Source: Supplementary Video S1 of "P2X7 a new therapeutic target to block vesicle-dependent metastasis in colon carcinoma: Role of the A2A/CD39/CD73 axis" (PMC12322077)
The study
The authors work with mouse (CT26) and human (HCT116) colon carcinoma cell lines, mouse tumour models and patient samples. They study P2X7, a receptor for extracellular ATP, and test what activating or blocking it does to tumour cells.

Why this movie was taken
It is the agonist-only recording of CT26 cells; a companion movie shows CT26 cells pre-treated with a P2X7 antagonist. Live cells on glass coverslips were imaged by confocal microscopy and stimulated with the P2X7 agonist BzATP (300 µM); no antagonist is present here. Red is PKH26, a plasma membrane dye. Green is quinacrine, which stains ATP and nucleic acids. Single panel, both colours merged. Images were acquired before (time 0) and after stimulation, 30 min in total over 120 frames, so about 15 s per frame if evenly spaced. The exact frame of agonist addition is not stated. No clock or scale bar is visible in the two frames seen.

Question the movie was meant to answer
Does the P2X7 agonist change the cells, their membrane or their quinacrine-stained content, or the space around them, and if so when and where?

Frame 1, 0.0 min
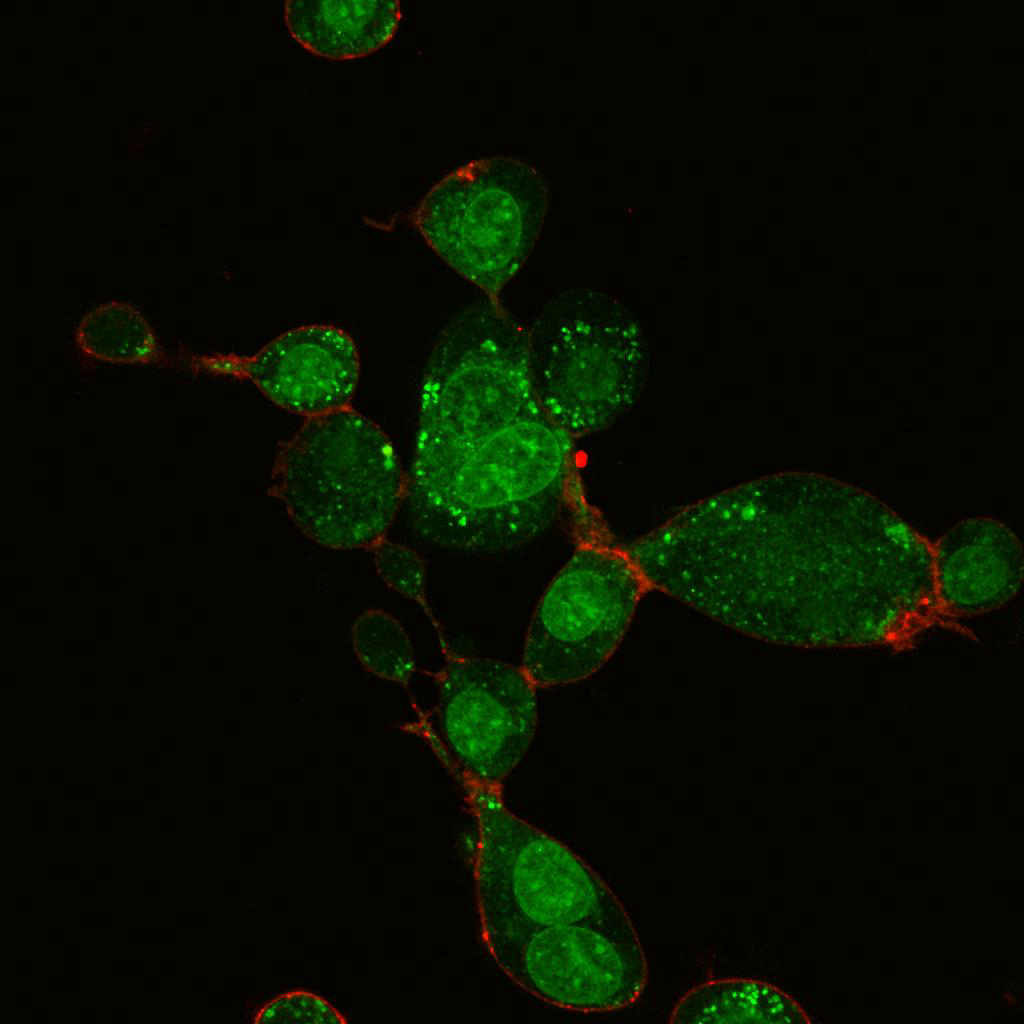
These CT26 carcinoma cells are at rest, before any visible agonist response, and form a loose, branching cluster joined by broad contacts and thin membrane bridges. PKH26 traces mostly smooth, continuous cell margins and is strongest at junctions and short ruffled protrusions, where folded or apposed membranes probably stack more dye into the optical section. Quinacrine marks nuclei, with brighter internal patches consistent with nucleic-acid binding, and many cytoplasmic puncta. These are probably ATP-storing vesicles and lysosomes, but quinacrine is a weak base trapped by acidity, so a punctum is not proof of ATP. One elongated cell contains two nuclei, and the central cell mass holds at least two, suggesting multinucleation or overlapping cells.

P2X7 is a trimeric channel gated by high extracellular ATP. In other cells its opening admits Na⁺ and Ca²⁺ and releases K⁺; sustained activation can cause swelling, blebbing, vesicle shedding and lysosome exocytosis. BzATP will test whether these cells respond in this way. For now they keep their puncta and nuclear stain, show no obvious blebbing, and the surrounding medium is nearly empty. The intense PKH26 particle beside the central mass is probably a dye aggregate or pre-existing debris, so it should not be counted as agonist-induced release.

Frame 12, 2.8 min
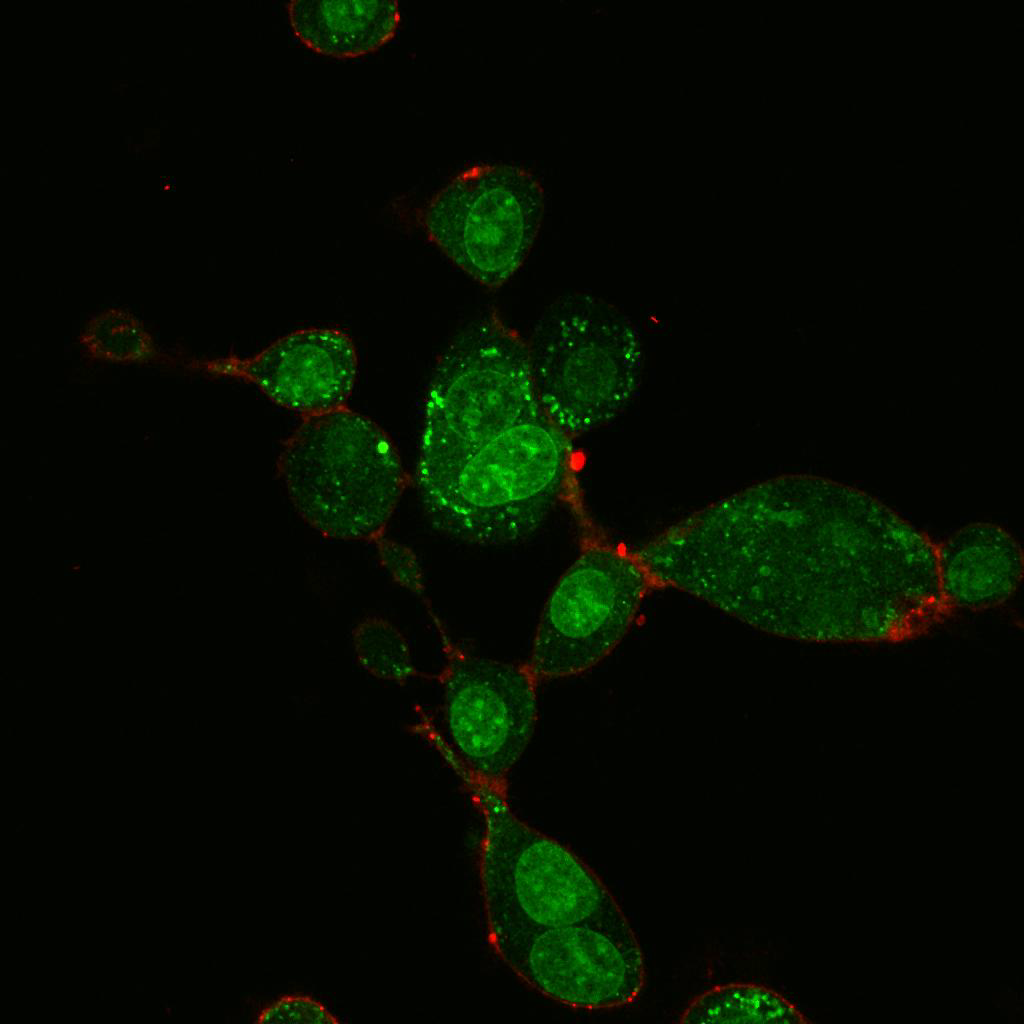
The CT26 cells show no clear P2X7-type response yet. They keep their nuclear quinacrine stain and most of their puncta, with no obvious swelling or general blebbing. The membrane changes only locally: a compact PKH26 spot appears at the junction between the spindle-shaped cell and the large cell within the first minute and persists, and later small spots stand out along the binucleate cell's margin. These could be membrane gathering into folds or small blebs, an early effect of Ca²⁺ entry if BzATP is already present, but settling dye aggregates would look similar.

After about 1.8 min, thin processes and the bridge from the uppermost cell fade while several cell profiles narrow slightly. Retraction or rounding is possible, but the blurring of these structures across the cluster fits a small focus shift better, so neither shrinkage nor bridge breakage is established. PKH26 particles appear briefly at separate places in the medium, probably drifting debris, and are not evidence of shedding.

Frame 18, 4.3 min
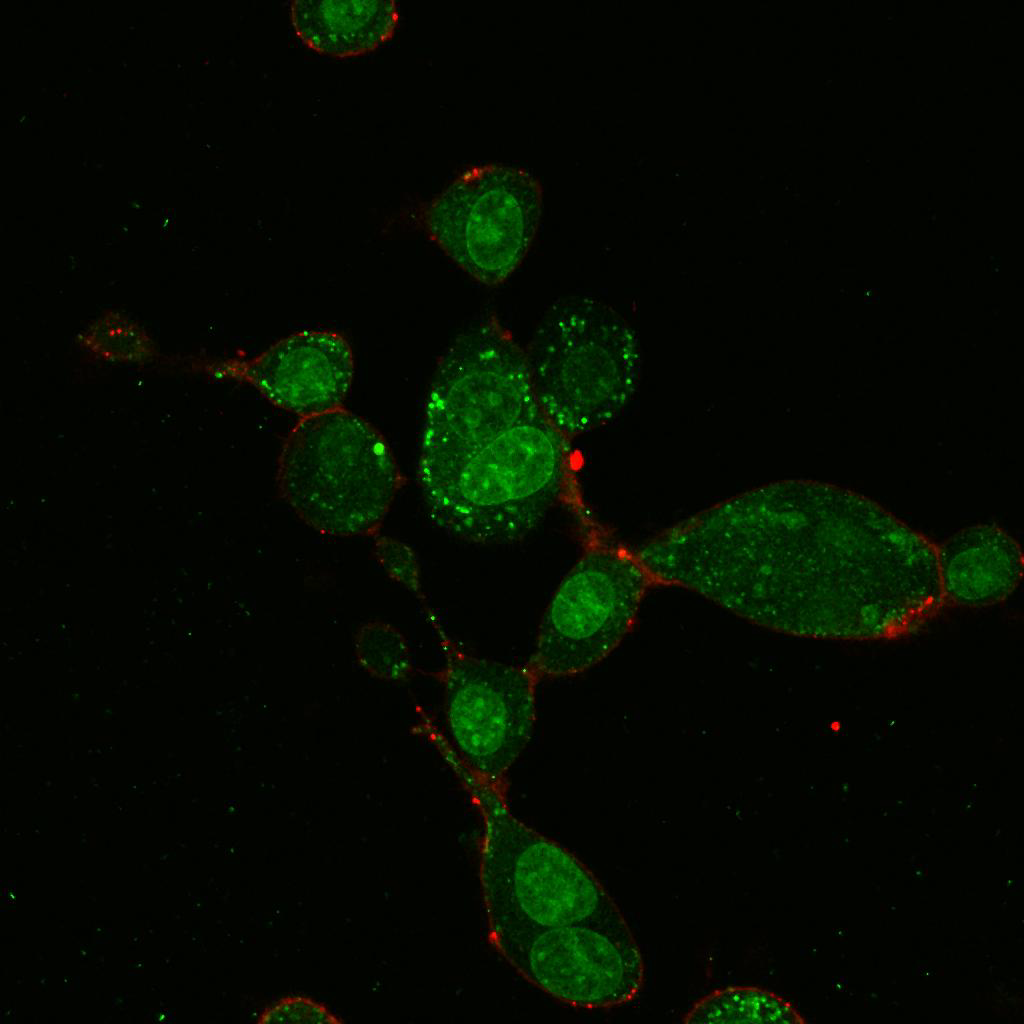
The space around the CT26 cells and the stain inside them begin to change together. Between 4.0 and 4.3 min the nearly empty medium gains about 90 small quinacrine-positive specks, some of them short streaks, as if moving during the scan; in the same frame, diffuse quinacrine slips by about 10% in every cell examined, after more than a minute of steady signal. Vesicle or lysosome exocytosis could release such material, but the puncta stay in place, and the specks are no denser beside cells than far from them, without an obvious PKH26 coat. They also enter unevenly, on two sides of the field first. More likely BzATP has just been added: mixing could stir up stained debris, or the agonist could form particles with free quinacrine, which binds adenine nucleotides. If so, the membrane spots seen earlier predate stimulation and are not a P2X7 effect.

New quinacrine points also lie along the thin intercellular bridges, where specks may have landed or vesicles moved into view. The PKH26-rich patch at the large cell's far end thins into a beaded line, through ruffle flattening or slight refocusing. No swelling or general blebbing is visible.

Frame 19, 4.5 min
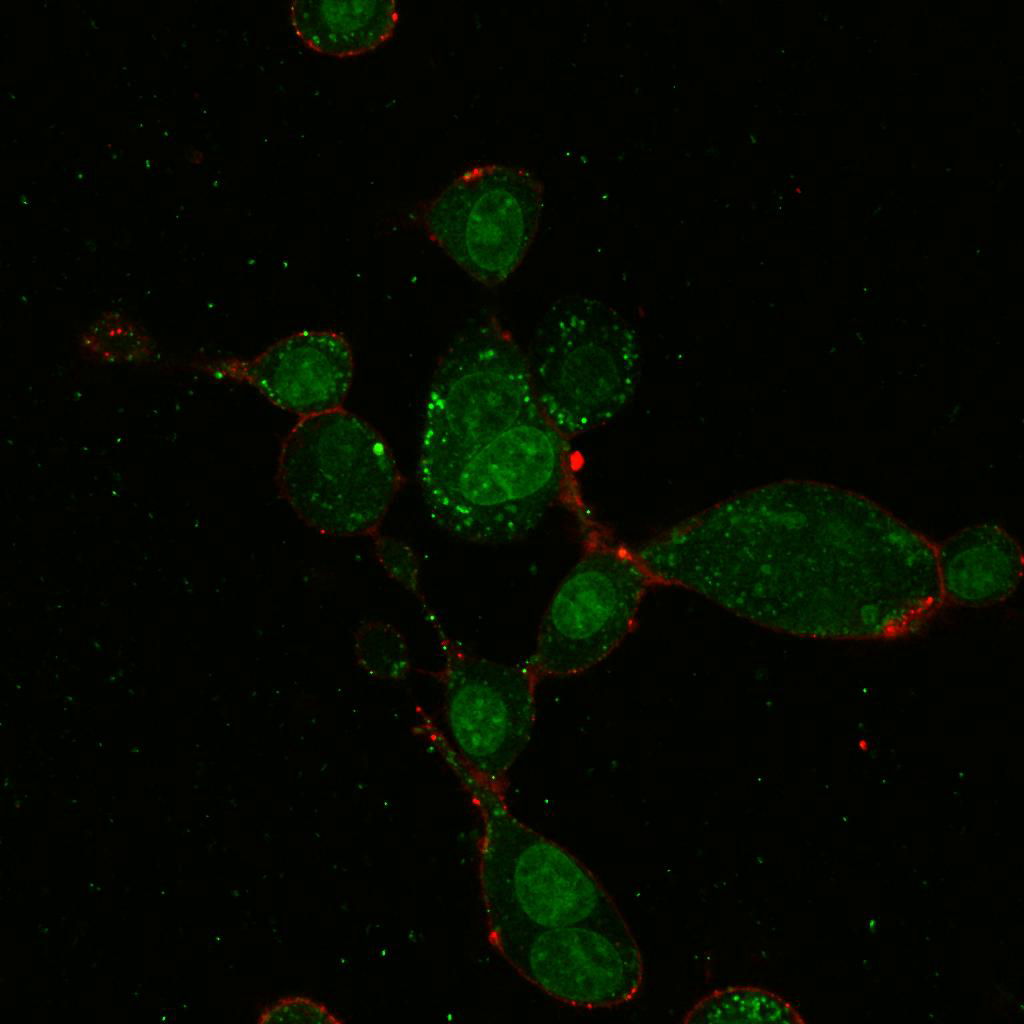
The quinacrine-positive material keeps spreading through the medium, and the CT26 cells now lose diffuse quinacrine abruptly while holding their shape. At 4.3 min the specks lay mostly around the binucleate cell and the lateral side of the cluster, and 15 s later, about twice as numerous, they also surround the uppermost cells. This staged spread across cell-free space, with no enrichment near any cell, favours particles carried in or formed as added BzATP mixes, over exocytosis. The loose PKH26 particle also shifts while the one beside the central mass stays put, consistent with moving fluid. Some specks remain along the bridges and at the junction below the spindle-shaped cell, so they have probably stuck to membrane there.

Nuclear and cytoplasmic quinacrine falls by about a quarter in 15 s, to roughly two thirds of its level at 4.0 min, by nearly the same fraction in every cell, yet the puncta persist. Bleaching is too slow to explain this after minutes of steady stain. A change reaching all cells at once, such as dilution or binding of free dye outside, fits best, so the loss is not evidence of ATP release. Membrane outlines show no swelling or new blebs.

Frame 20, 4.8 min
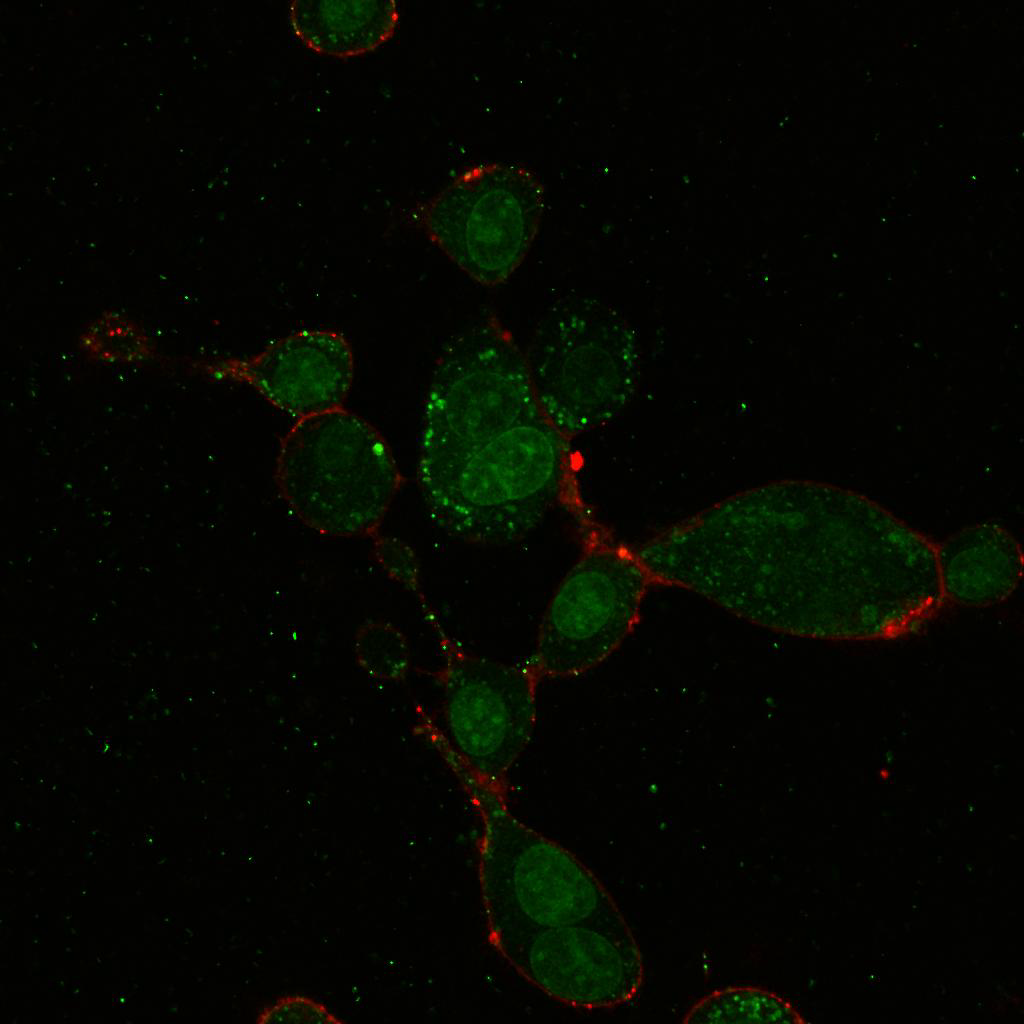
The CT26 cells still show no structural response, but their diffuse quinacrine stain has fallen again by about a quarter, to half its level of 45 s earlier. The fall is shared by the large cell's cytoplasm and every nucleus, in nearly the same proportion, while most puncta persist, including the bright one in the round cell. Puncta in the cell beside the central mass also weaken, but none visibly leaves it. Because the loss is fast, shared and mostly diffuse, dye re-equilibrating with a medium whose free dye has been diluted or bound explains it more simply than vesicle exocytosis or bleaching. P2X7-driven ion entry could also weaken dye retention, but these frames cannot separate the two.

Specks in the medium have changed position almost completely, and the loose PKH26 particle has drifted again, so fluid is probably still moving. Specks on the bridges stay in place, and a few now sit on the uppermost cell's short process, supporting adhesion to membrane. PKH26 outlines remain continuous, without swelling or new blebs.

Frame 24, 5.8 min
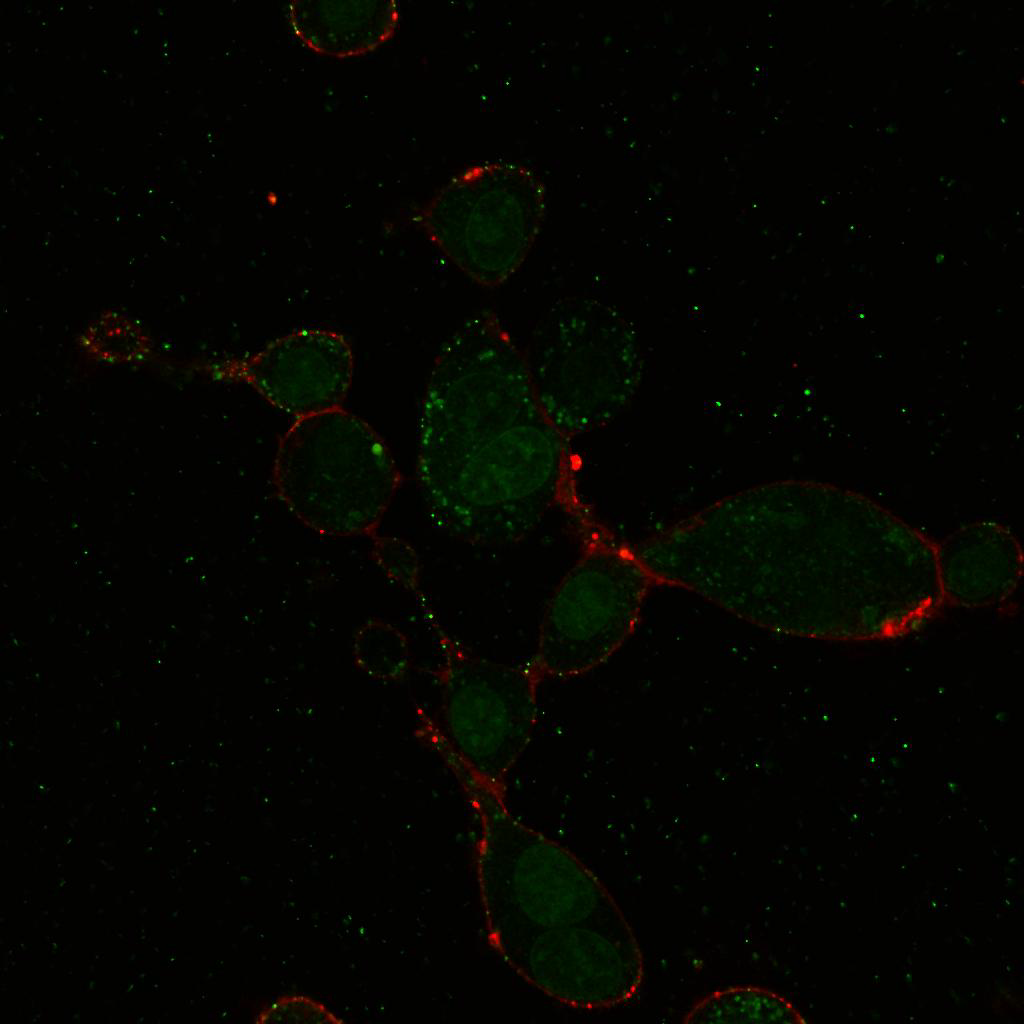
The CT26 cells have lost about three quarters of their diffuse quinacrine in under two minutes. Nucleus and cytoplasm fall almost in step, to about a quarter of the 4.0 min level in every cell, along a curve that halves about every 45 s and is already slowing. Chromatin detail fades in the central mass and binucleate cell. Vesicular puncta weaken less, keeping about half their contrast in the central mass, and mostly stay in place, including the bright one in the round cell, so no wave of exocytosis is evident.

Bleaching can be set aside, because the stain was steady until the specks appeared and those held on the bridges stay bright. Probably the dye equilibrium has shifted: BzATP may bind free quinacrine outside, or P2X7-driven depolarization and cation permeability may let the positively charged dye escape. The uniform fraction lost across cells suits a change in the medium better, but does not exclude the receptor. Acid trapping, which retains quinacrine in lysosomes of other cells (PMC7464812), would slow its loss from vesicles.

More quinacrine specks dot the uppermost cells' margins, probably by adhesion. PKH26 outlines remain continuous and almost unmoved, so any P2X7 opening has not yet caused obvious swelling, blebbing or membrane rupture.

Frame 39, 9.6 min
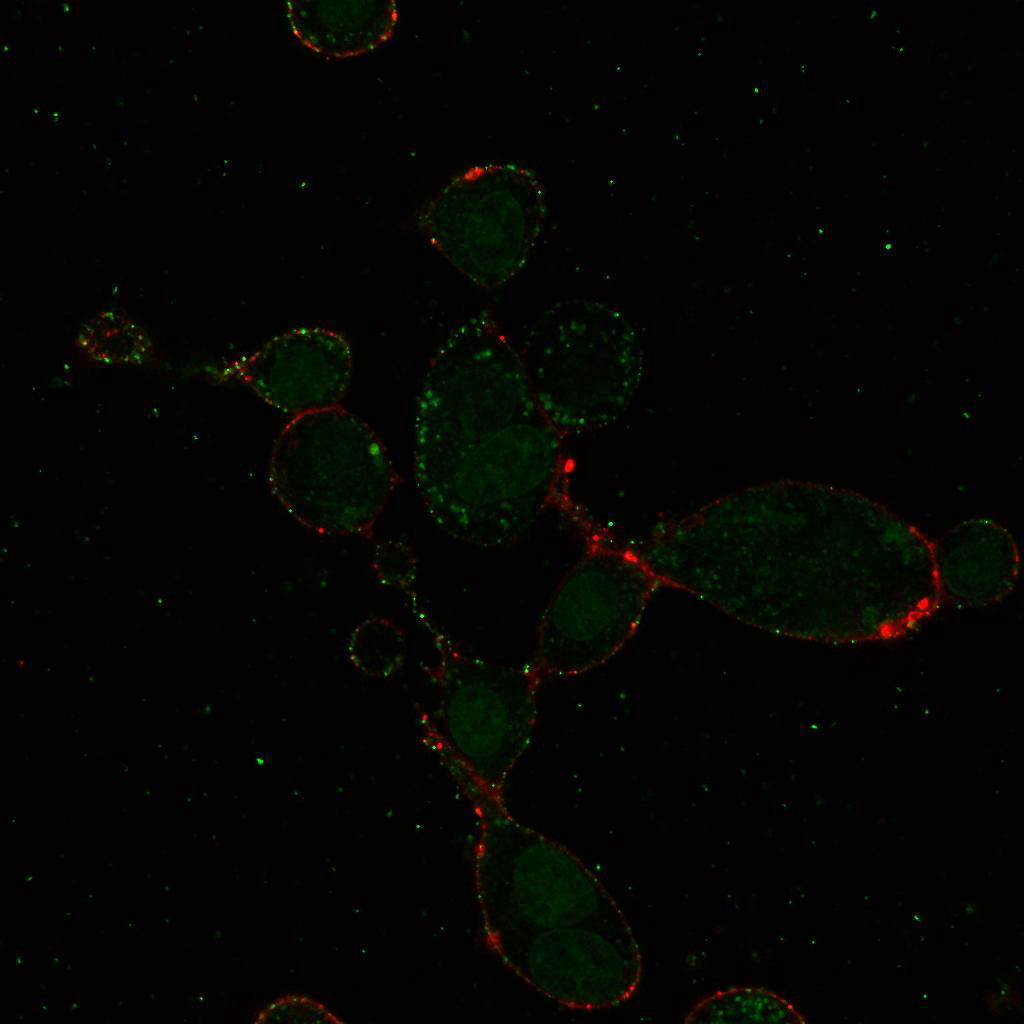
The CT26 cells have stopped losing most of their diffuse quinacrine and sit on a low plateau, while quinacrine-positive specks gather on their surfaces. The steep fall ends at about 6.3 min; since then most nuclei have stayed near a quarter of their starting stain. Only the central mass and its neighbour still fade slowly, with a now faint chromatin pattern. The plateau fits dye settling to a new balance with the medium rather than continuing bleaching or progressive leakage. Many puncta persist in the central mass and its neighbour, probably because acidic vesicles retain the dye better than nucleic acids do. A P2X7-dependent permeability change remains possible, but mass exocytosis does not fit.

Specks in the medium peak in number near 6 min and then become sparser, by almost half, as more dot the PKH26-labelled margins of the uppermost cells, the small round profiles and the bridges. Adhesion of outside particles explains this best, although vesicles docking from inside cannot be excluded at individual points.

A faint rounded quinacrine-stained body inside the large cell's far end was already there at 2.8 min and keeps its size, so it is probably an internal compartment, not an early bleb. Membranes stay continuous, so any P2X7 activation has not produced widespread blebbing or lysis.

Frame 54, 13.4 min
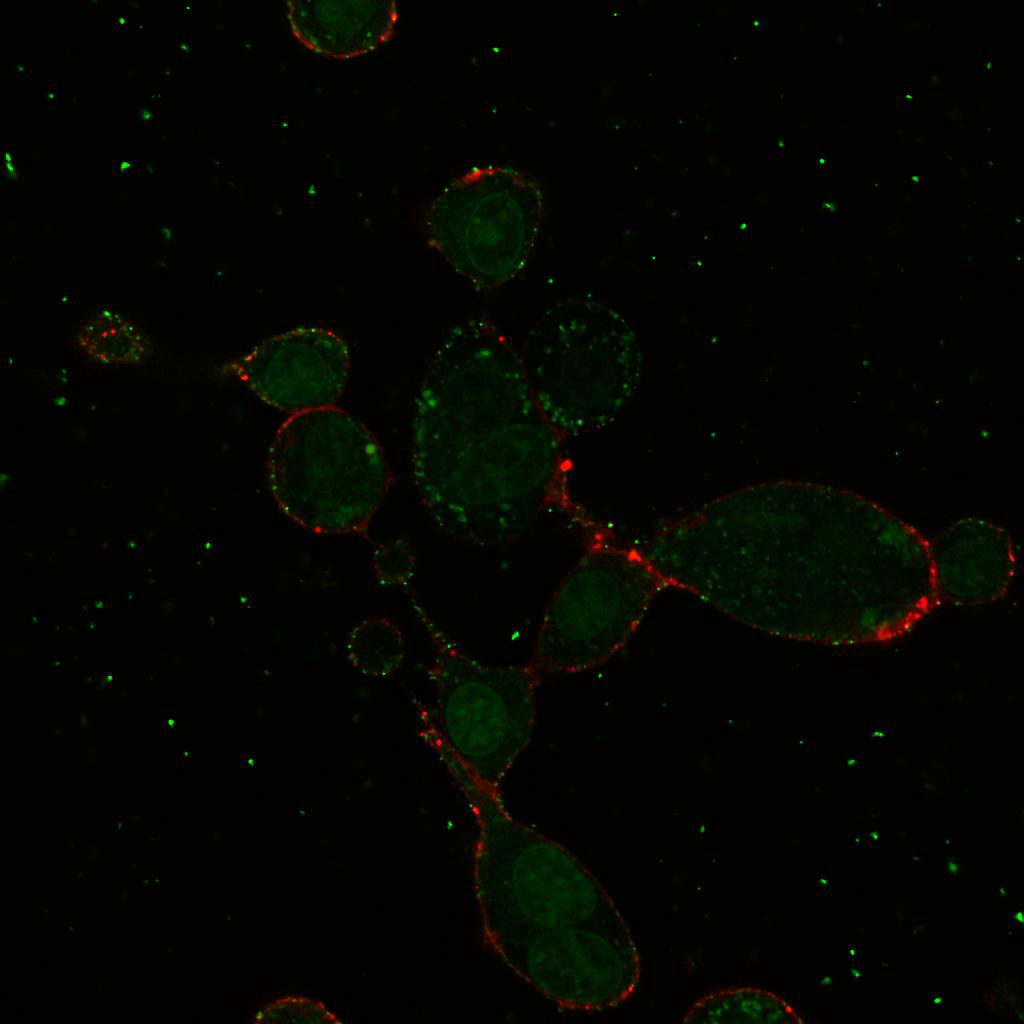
The CT26 nuclei leave their low plateau and start to regain quinacrine, while membranes and cell shapes hold. From about 12 min, nuclear stain strengthens in the triangular cell, the binucleate cell and the uppermost cells, by roughly a quarter by 13.4 min, still only about a third of the starting level; nuclear rims and chromatin patches become clearer. The central mass hardly recovers yet. A small focus shift could sharpen the nuclei, since some thin processes fade at the same time. If the recovery is real, it argues against bleaching and against simple one-way leakage through P2X7. Dye may be returning to nucleic acids, but chromatin condensation cannot be excluded.

Outside, the fine specks give way to fewer, larger and brighter particles, suggesting clumping. Membrane and bridge specks persist to about 12.6 min, then weaken, so some may have detached, dissolved or left focus. Dissolving particles could return dye to the cells, but that is a guess. Puncta remain in the central mass and its round neighbour, again arguing against mass exocytosis. The rounded body inside the large cell's far end has not changed into a bleb.

